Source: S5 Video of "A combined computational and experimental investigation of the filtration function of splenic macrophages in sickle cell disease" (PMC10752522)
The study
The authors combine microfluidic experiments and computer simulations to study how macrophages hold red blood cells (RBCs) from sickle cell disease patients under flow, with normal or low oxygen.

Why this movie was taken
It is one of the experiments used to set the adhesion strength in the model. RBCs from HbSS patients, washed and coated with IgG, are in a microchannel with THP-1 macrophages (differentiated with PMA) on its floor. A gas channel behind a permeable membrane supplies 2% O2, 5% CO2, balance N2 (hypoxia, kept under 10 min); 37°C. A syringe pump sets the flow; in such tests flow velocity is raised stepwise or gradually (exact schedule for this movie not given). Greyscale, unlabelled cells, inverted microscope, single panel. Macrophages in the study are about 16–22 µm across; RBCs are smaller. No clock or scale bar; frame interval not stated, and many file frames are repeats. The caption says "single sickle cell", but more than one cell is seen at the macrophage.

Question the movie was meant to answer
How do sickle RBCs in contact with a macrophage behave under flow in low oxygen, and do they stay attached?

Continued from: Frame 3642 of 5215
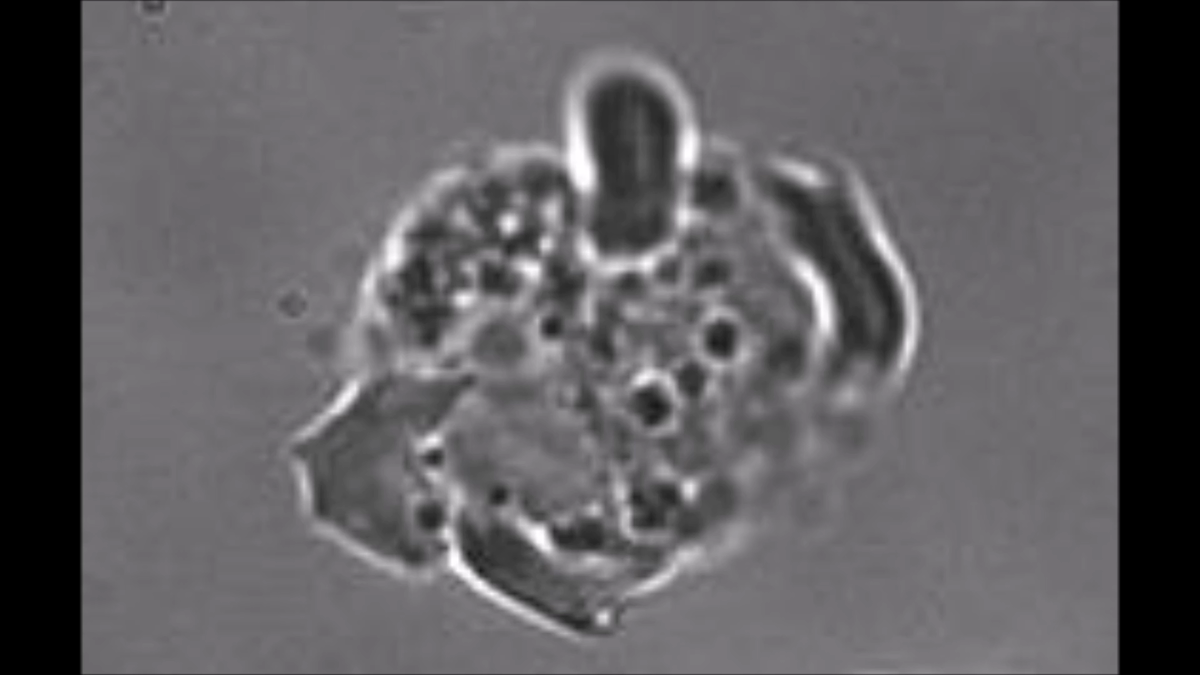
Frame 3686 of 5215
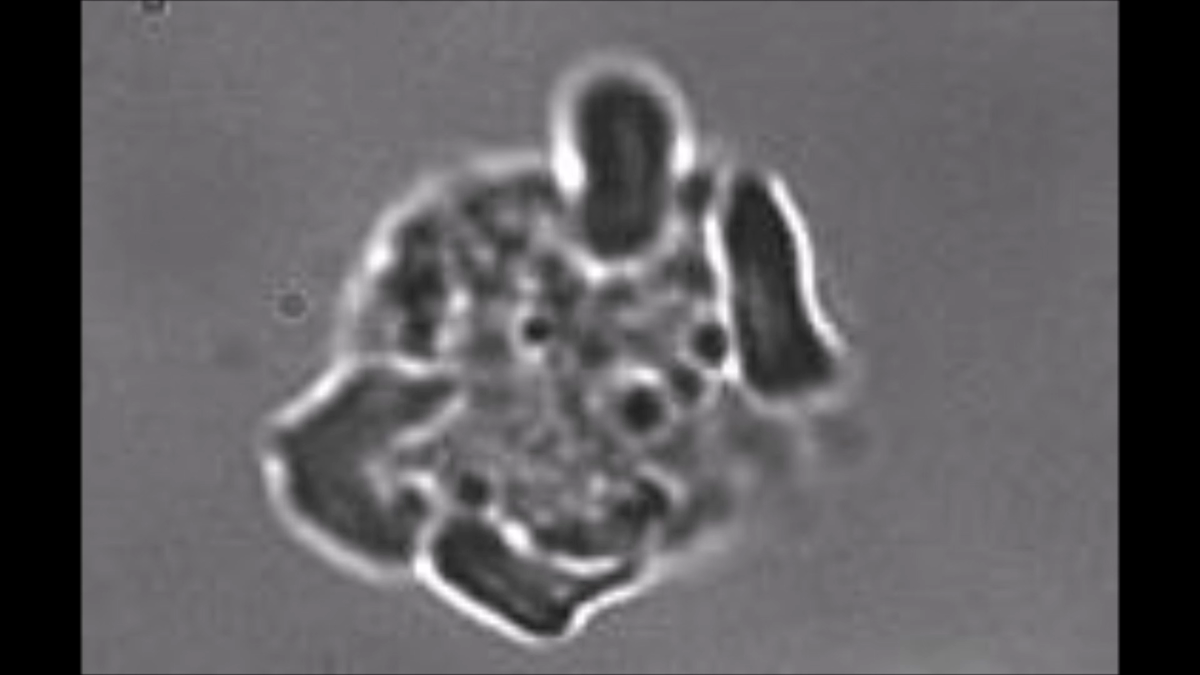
The flank-held sickle cell turns over against the macrophage, the clearest sign so far of a mechanical load on these contacts. After a still start, its dark, narrow profile becomes pale and about half as wide again, with its outer rim still in place while an inner edge moves inward. It then closes into a dark, straighter rod about its own width further in. A flat, stiff blade rolling through its broad face about its contact would look like this; the speed and crisp outline argue against engulfment. In one normal-oxygen recording from the same study, paired sickle cells likewise turned edge-on as flow streaks appeared.

The flow is evidently rising here too. A faint particle resting beside the macrophage leaves along the suggested flow direction during the turn. In that step the lower cell and lower-left body shift the same way, about twice as far as the macrophage's central vesicles and the upright cell, having first eased slightly against the flow. Drag pressing the upstream cell inward and pulling the downstream ones outward fits. No cell is lost. Focus changes too, but the lower-left body now looks dark, smooth and angular like the others, strengthening the case for a fourth sickle cell.

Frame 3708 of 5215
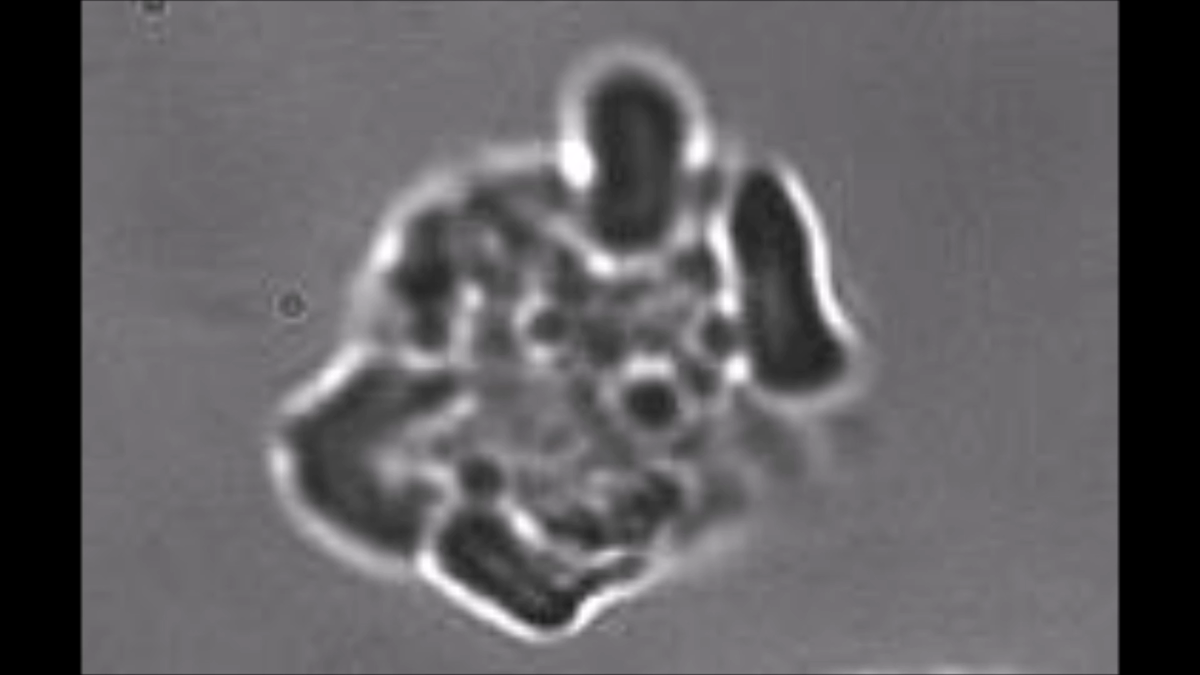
The macrophage and its sickle cells, probably four, move together as one unit while the flow speeds up, and none of the contacts visibly slips or peels. The faint particle that left the macrophage now travels away faster and faster and ends as a streak, so the fluid is accelerating along the suggested flow direction.

After holding nearly still for most of the interval, the upright cell, the central vesicles and the two lower bodies all shift by a similar small amount, against that flow, and the flank-held cell goes with them. Drag would push them the other way, and the flank-held cell does not swing back out, so elastic recoil fits poorly. A small movement of the channel or stage fits better; rising pressure flexing a soft channel is one possible cause.

Focus changes in the same step, softening granules and rounding the flank-held cell's lower corners; this is not HbS polymer melting. A background speck neither moves nor blurs, so it is probably dirt in the optics and cannot serve as a fixed reference for the channel floor.

The upright cell's overlap is no deeper, so uptake remains unproven.

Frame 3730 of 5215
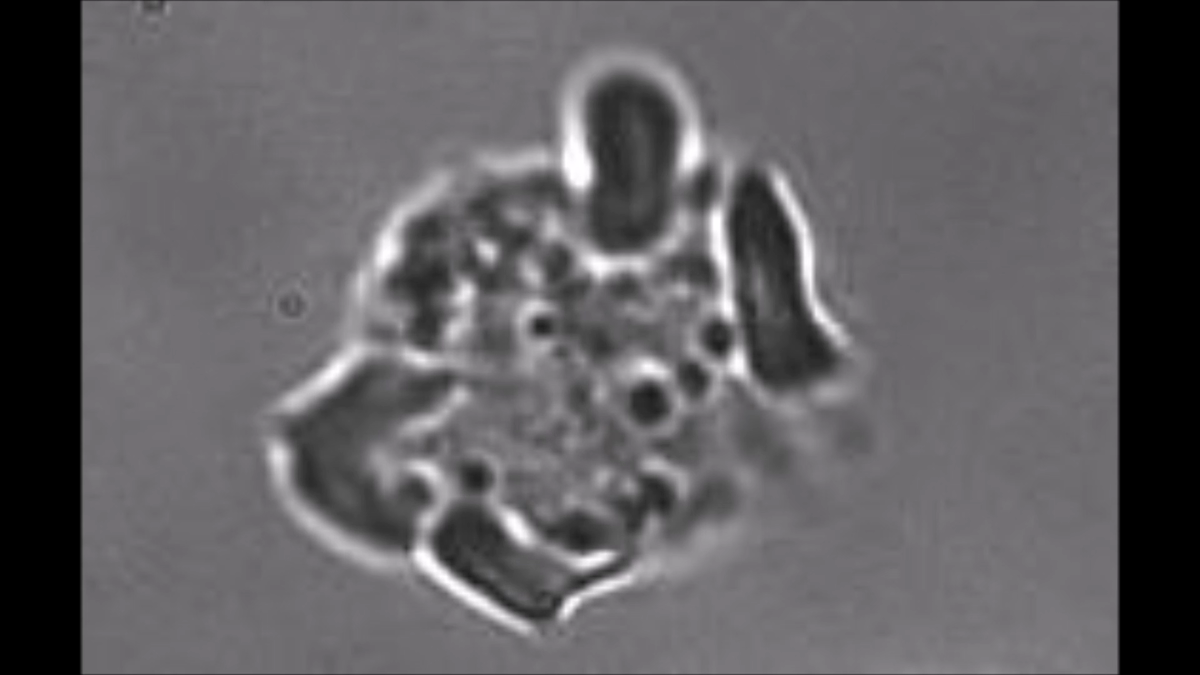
The macrophage keeps all four probable sickle cells attached, and nothing suggests that any contact is failing or deepening. Most of the apparent change is refocusing: granules sharpen gradually across the cytoplasm, and the flank-held cell regains its angular lower corners. This supports the earlier reading that their rounding was optical, so the red cell has probably stayed stiff with HbS polymer throughout.

In the sharper view, the macrophage is packed with fine granules and several larger round vesicles. The largest central vesicle and its neighbours beside the flank-held cell keep nearly the same arrangement, so there is little net transport over this short stretch. Their contents could be lipid, fluid or ingested material; contrast alone cannot tell.

The group shifts slightly back along the suggested flow direction. The lower cell moves farthest and the upright cell and central vesicles much less, so drag on a soft body explains this better than channel movement alone. The upright cell's overlap and rounded inner end are unchanged, which fits stable surface adhesion better than advancing uptake.

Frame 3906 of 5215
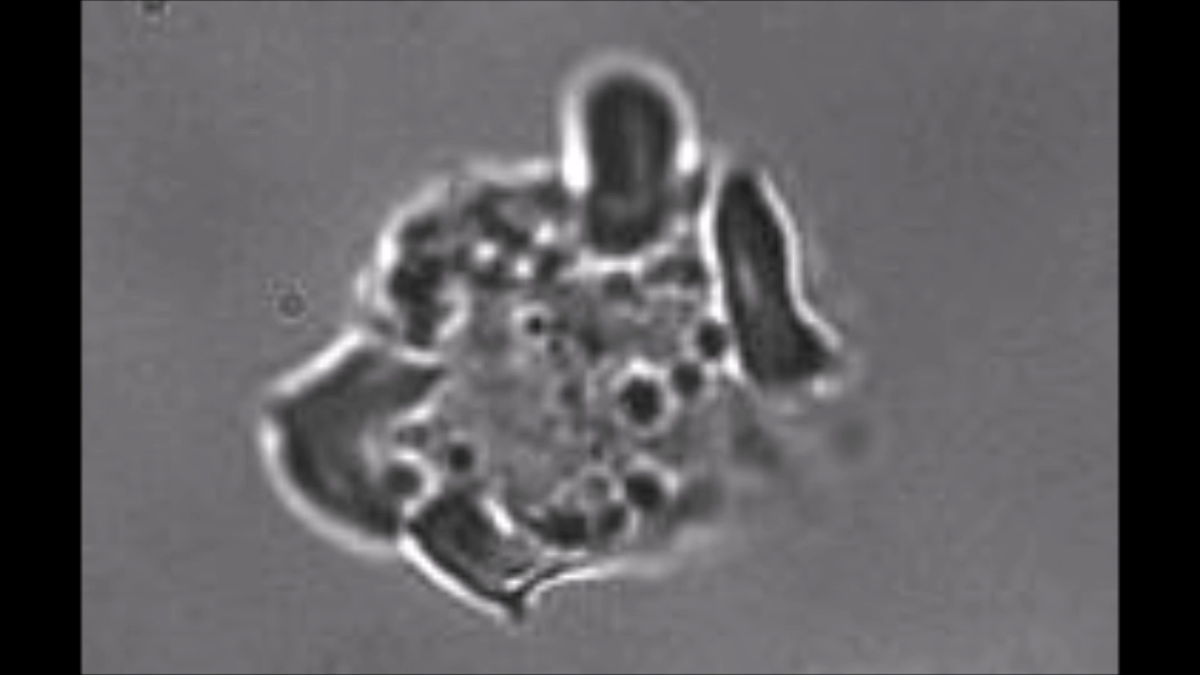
The macrophage deforms gently under its load and still keeps all four probable sickle cells. The lower cell is displaced most, sliding along the suggested flow direction, and two nearby vesicles shift with it. The flank-held cell moves inward the same way, while the upright cell hardly moves. Stage movement would shift everything equally, so this looks more like shear of a soft body held more firmly in some places than others, probably by drag. Small jerks along the flow return at intervals of roughly 55 to 65 frames, so the drag is probably still pulsing.

The upper-left margin draws inward, opposite to that displacement, leaving a ruffled notch beside the lower-left cell. Contractile cortex may be pulling it in, and the granules there look more crowded.

The lower cell's outer corner sharpens into a thin point that continues as a fine strand along the macrophage's edge. This could be stretched red-cell membrane, a membrane tether or a tilted edge, so partial peeling cannot be excluded. No overlap deepens; the lower-left cell's inner point even withdraws slightly, which gives no support to uptake.

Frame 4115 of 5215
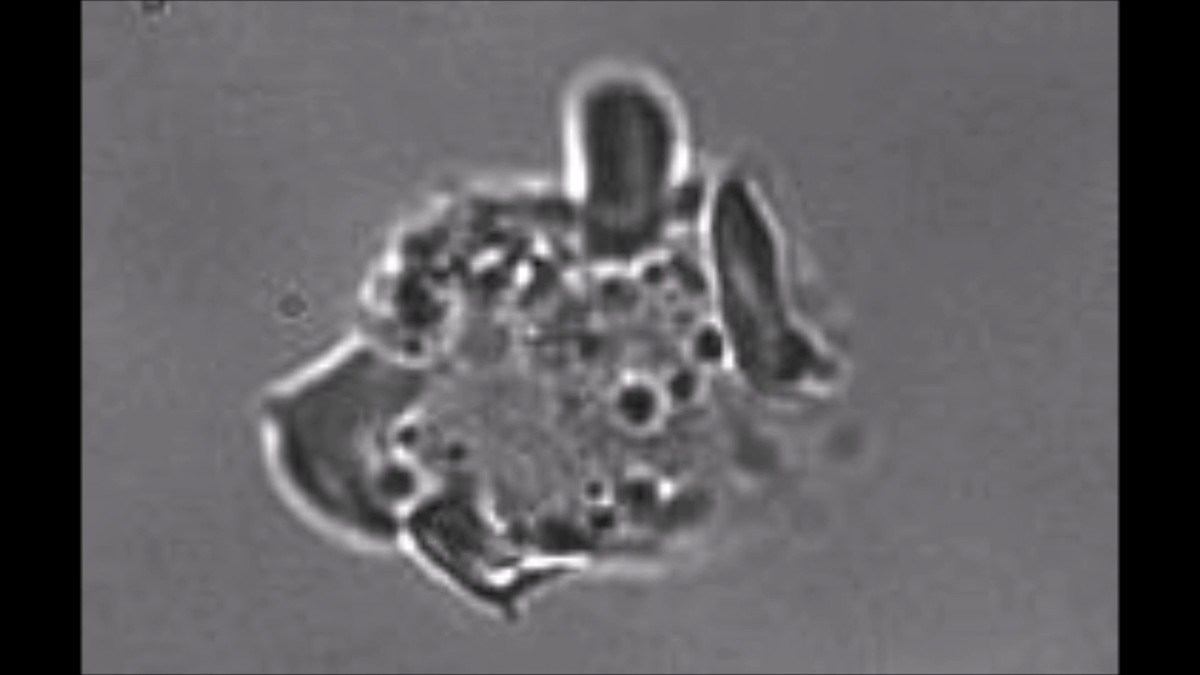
The macrophage keeps all four probable sickle cells attached, with most of the interval quiet and the visible changes concentrated near the end. The largest central vesicle and its neighbours keep their arrangement while smaller vesicles fade, shrink or appear elsewhere. Such simultaneous changes suggest a new focal plane more than rapid trafficking.

The granule-rich upper-left margin becomes more ruffled and a small lobe now borders the lower-left cell, whose inner point looks blunter. Actin-driven membrane could be folding over that point, but focus could also hide it, so this is not evidence of uptake. The upright cell moves slightly inward, yet the central vesicles and flank-held cell shift similarly, so its contact has not clearly deepened.

The flank-held cell looks narrower, with a distinct foot at its lower end, probably from slight tilt or refocusing of a stiff, polymer-distorted cell. The lower cell's strand broadens rather than lengthening, which weakens the case for a stretching tether or progressive peeling.

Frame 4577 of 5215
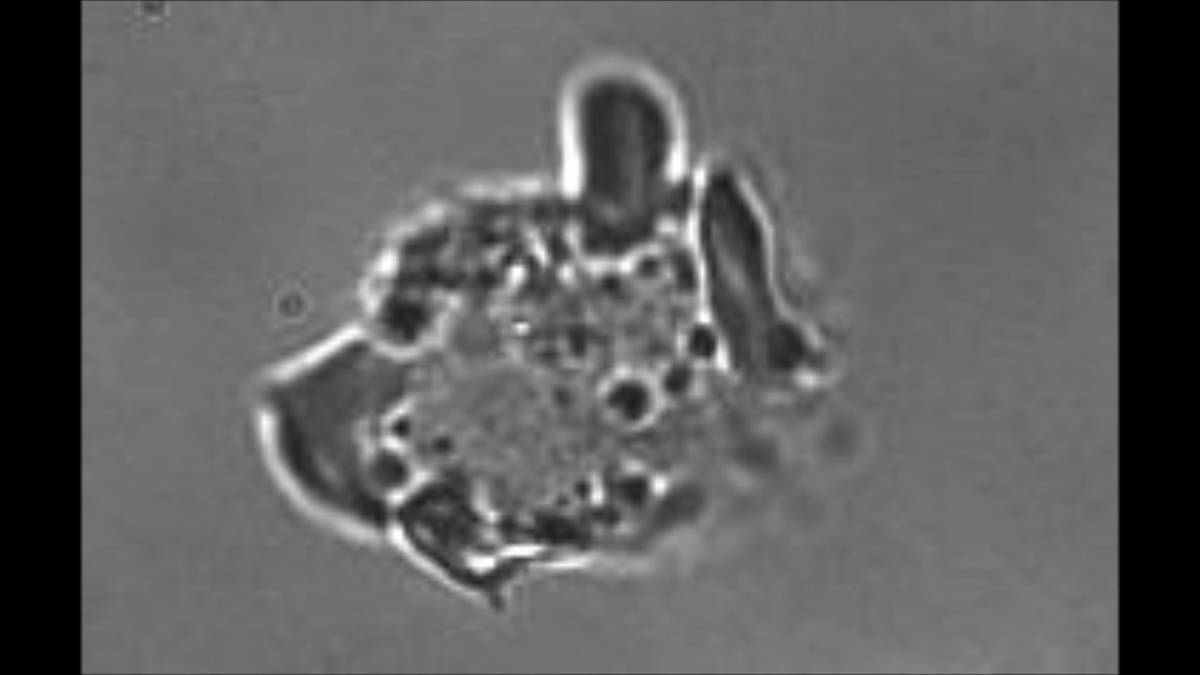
The macrophage keeps all four probable sickle cells attached as the group creeps along the suggested flow direction. The creep is made of small jerks, at first about every 55 frames, each partly springing back before the next, which suggests that drag is still arriving in pulses. It is uneven: the flank-held and lower cells move most, the central vesicles and upright cell about half as far or less, so the gap between upright and flank-held cells narrows. The lower-left cell moves mainly toward the macrophage's upper-left margin. This fits slow viscoelastic yielding of a soft cell under sustained, pulsing drag, with contractile cortex possibly contributing; stage drift alone would move everything equally.

The ruffled lobe beside the lower-left cell becomes more compact, and its irregular dark material gathers into one rounded body near that cell as a small dot beneath it disappears. Vesicles may be clustering or fusing there, although refocusing could also merge them. The lobe advances no further over the red cell, so membrane folding over its point gains no support.

The lower cell's strand does not lengthen and no overlap clearly deepens, so neither peeling nor uptake is evident.

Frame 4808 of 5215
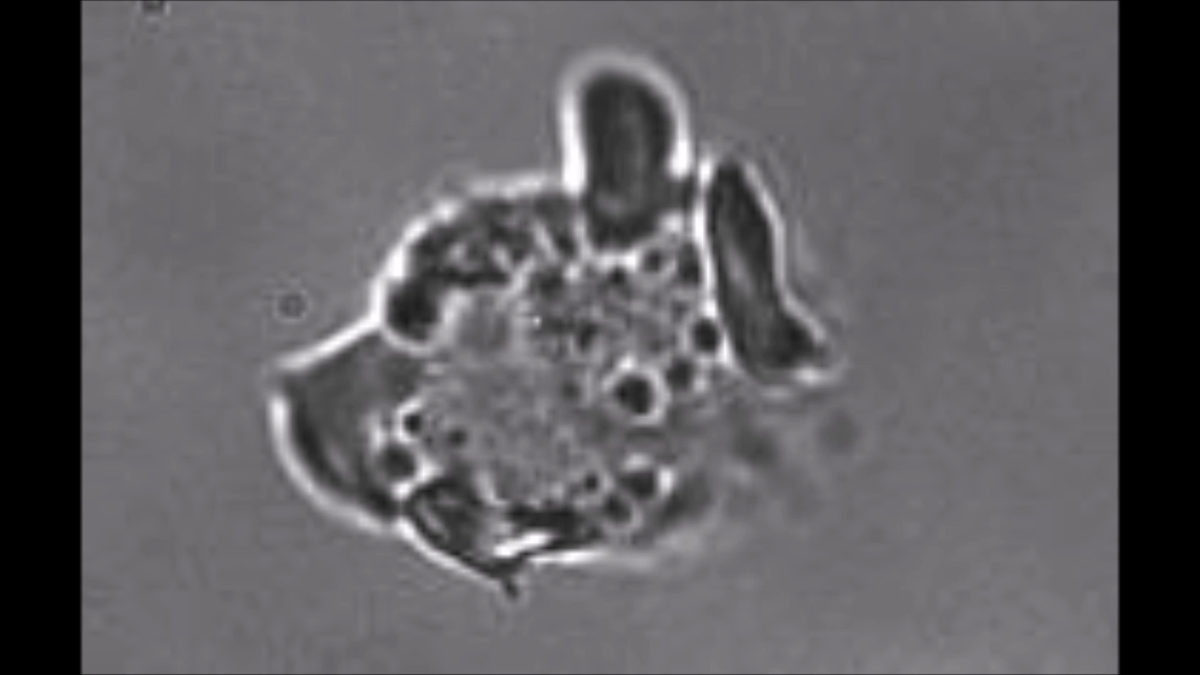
The macrophage springs part of the way back, still holding all four probable sickle cells, probably because the drag on it has dropped. For most of the interval the group still creeps slightly and jerks along the suggested flow direction. Late on, it moves quickly the other way, and no jerk follows. The flank-held, lower and lower-left cells move about twice as far as the central vesicles and the upright cell, so the gap between upright and flank-held cells reopens. Such uneven movement is deformation, which elastic recoil of the macrophage's body and cortex would explain better than a channel shift. Flow stopping or falling would release it; contraction may contribute, and no particle passes to show the flow directly.

Focus changes in the same step. The upper-left margin looks smoother, granules merge into a darker band, and the rounded body by the lower-left cell joins it, so its apparent lengthening is not good evidence of vesicle fusion.

The lower cell's strand moves with it without clearly lengthening, and no overlap deepens. The contacts tolerate this displacement, with neither detachment nor uptake evident.

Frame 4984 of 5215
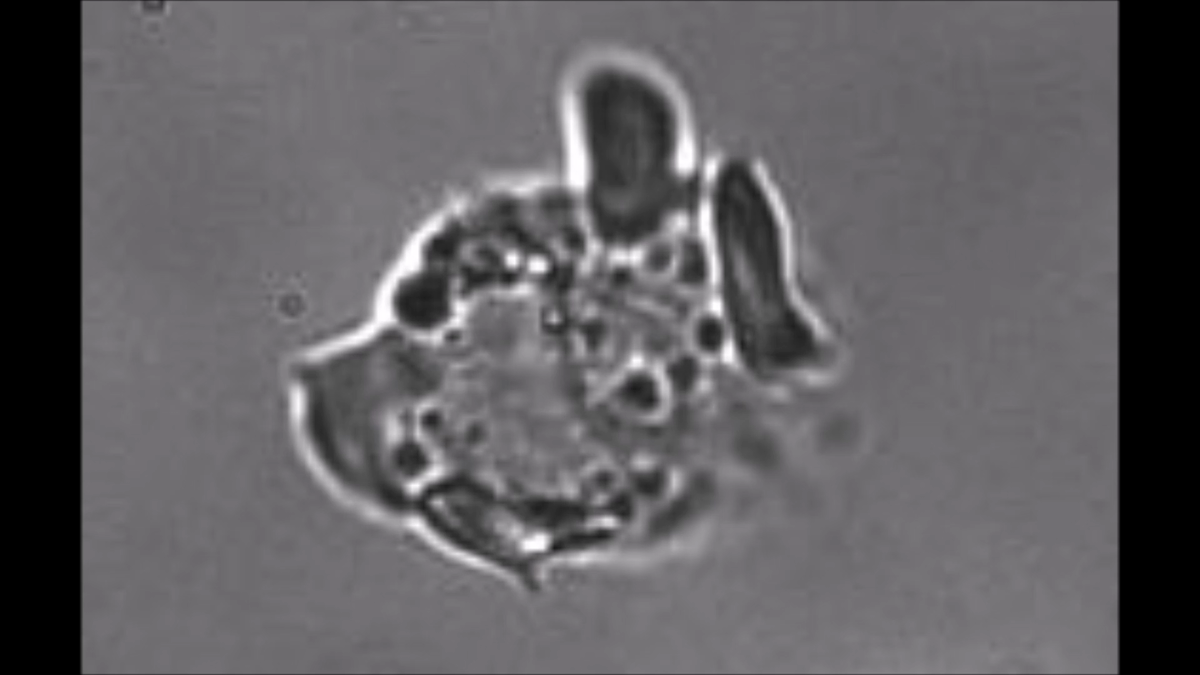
The macrophage is shortening along the suggested flow axis, drawing its downstream side inward while still holding all four probable sickle cells. The lower-left cell moves inward farthest, then the lower cell and the vesicles beside it; the flank-held cell, central vesicles and upright cell move less than half as far as the lower-left cell. This graded movement shows the body itself deforming. It slows steadily after the sudden recoil, and the small jerks seen earlier have not returned. Slow viscoelastic relaxation under weaker drag therefore fits well, although contractile actomyosin may also be pulling; no particle passes to show the flow directly.

The dark body beside the lower-left cell stands apart again as a round vesicle, and a small dot returns beneath it, so its earlier merging with its neighbours was probably optical rather than fusion. Bright granules appearing in the upper band may also reflect refocusing.

The lower cell's strand travels with its corner without lengthening, and the upright cell's overlap is unchanged, so neither peeling nor uptake is evident.

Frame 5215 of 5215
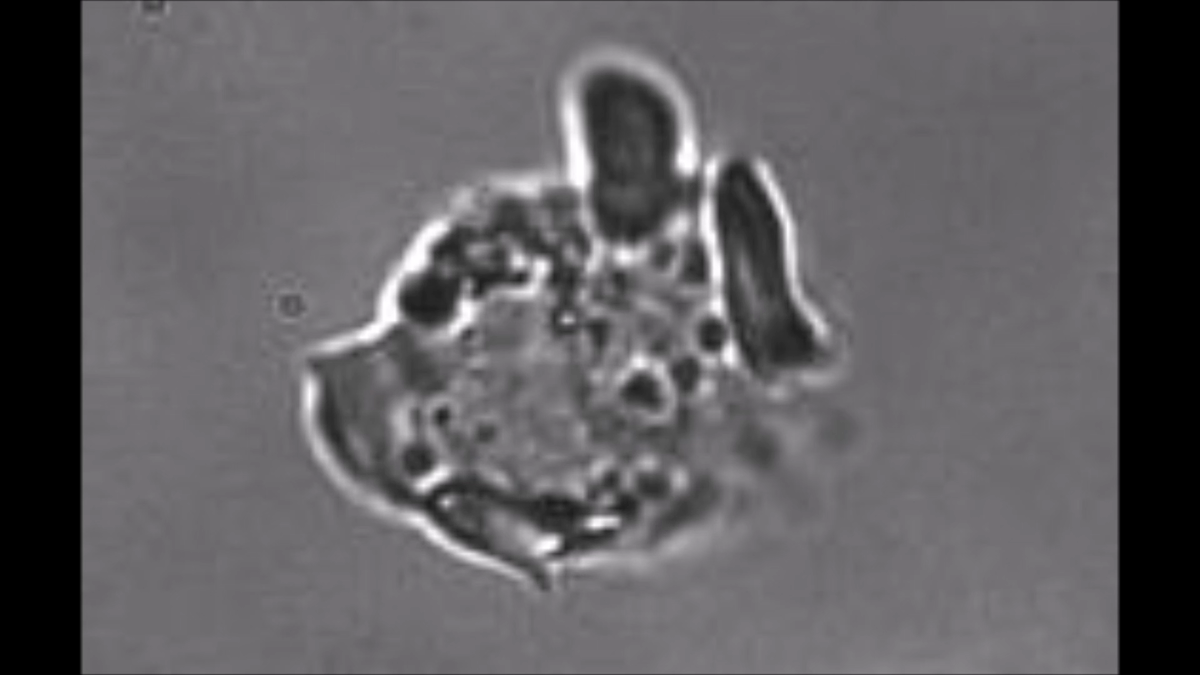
The macrophage continues to shorten along the suggested flow axis, ever more slowly, and the recording ends with all four probable sickle cells still attached. The lower-left cell is carried inward farthest, the lower cell and nearby vesicles about half as far, and the central vesicles, upright cell and flank-held cell only slightly. The same graded pattern persists without a step or jerk, which fits viscoelastic relaxation after a drop in drag. The lower-left cell ends well beyond where it lay before the earlier creep, so undoing that creep cannot be the whole cause; release of older strain or actomyosin contraction probably contributes.

Along the upper margin, the outline becomes more irregular and the bright granules dim, probably through small cortical movements and refocusing together.

The upright cell's overlap does not deepen, and the lower cell's strand travels with its tapered point without clear lengthening. The movie therefore shows sickle cells shifting and turning while staying bound in low oxygen, through flow that rose and pulsed, consistent with strong adhesion without demonstrated uptake. Because none detaches and the flow speed is not given, it cannot by itself give the force needed to break these contacts.

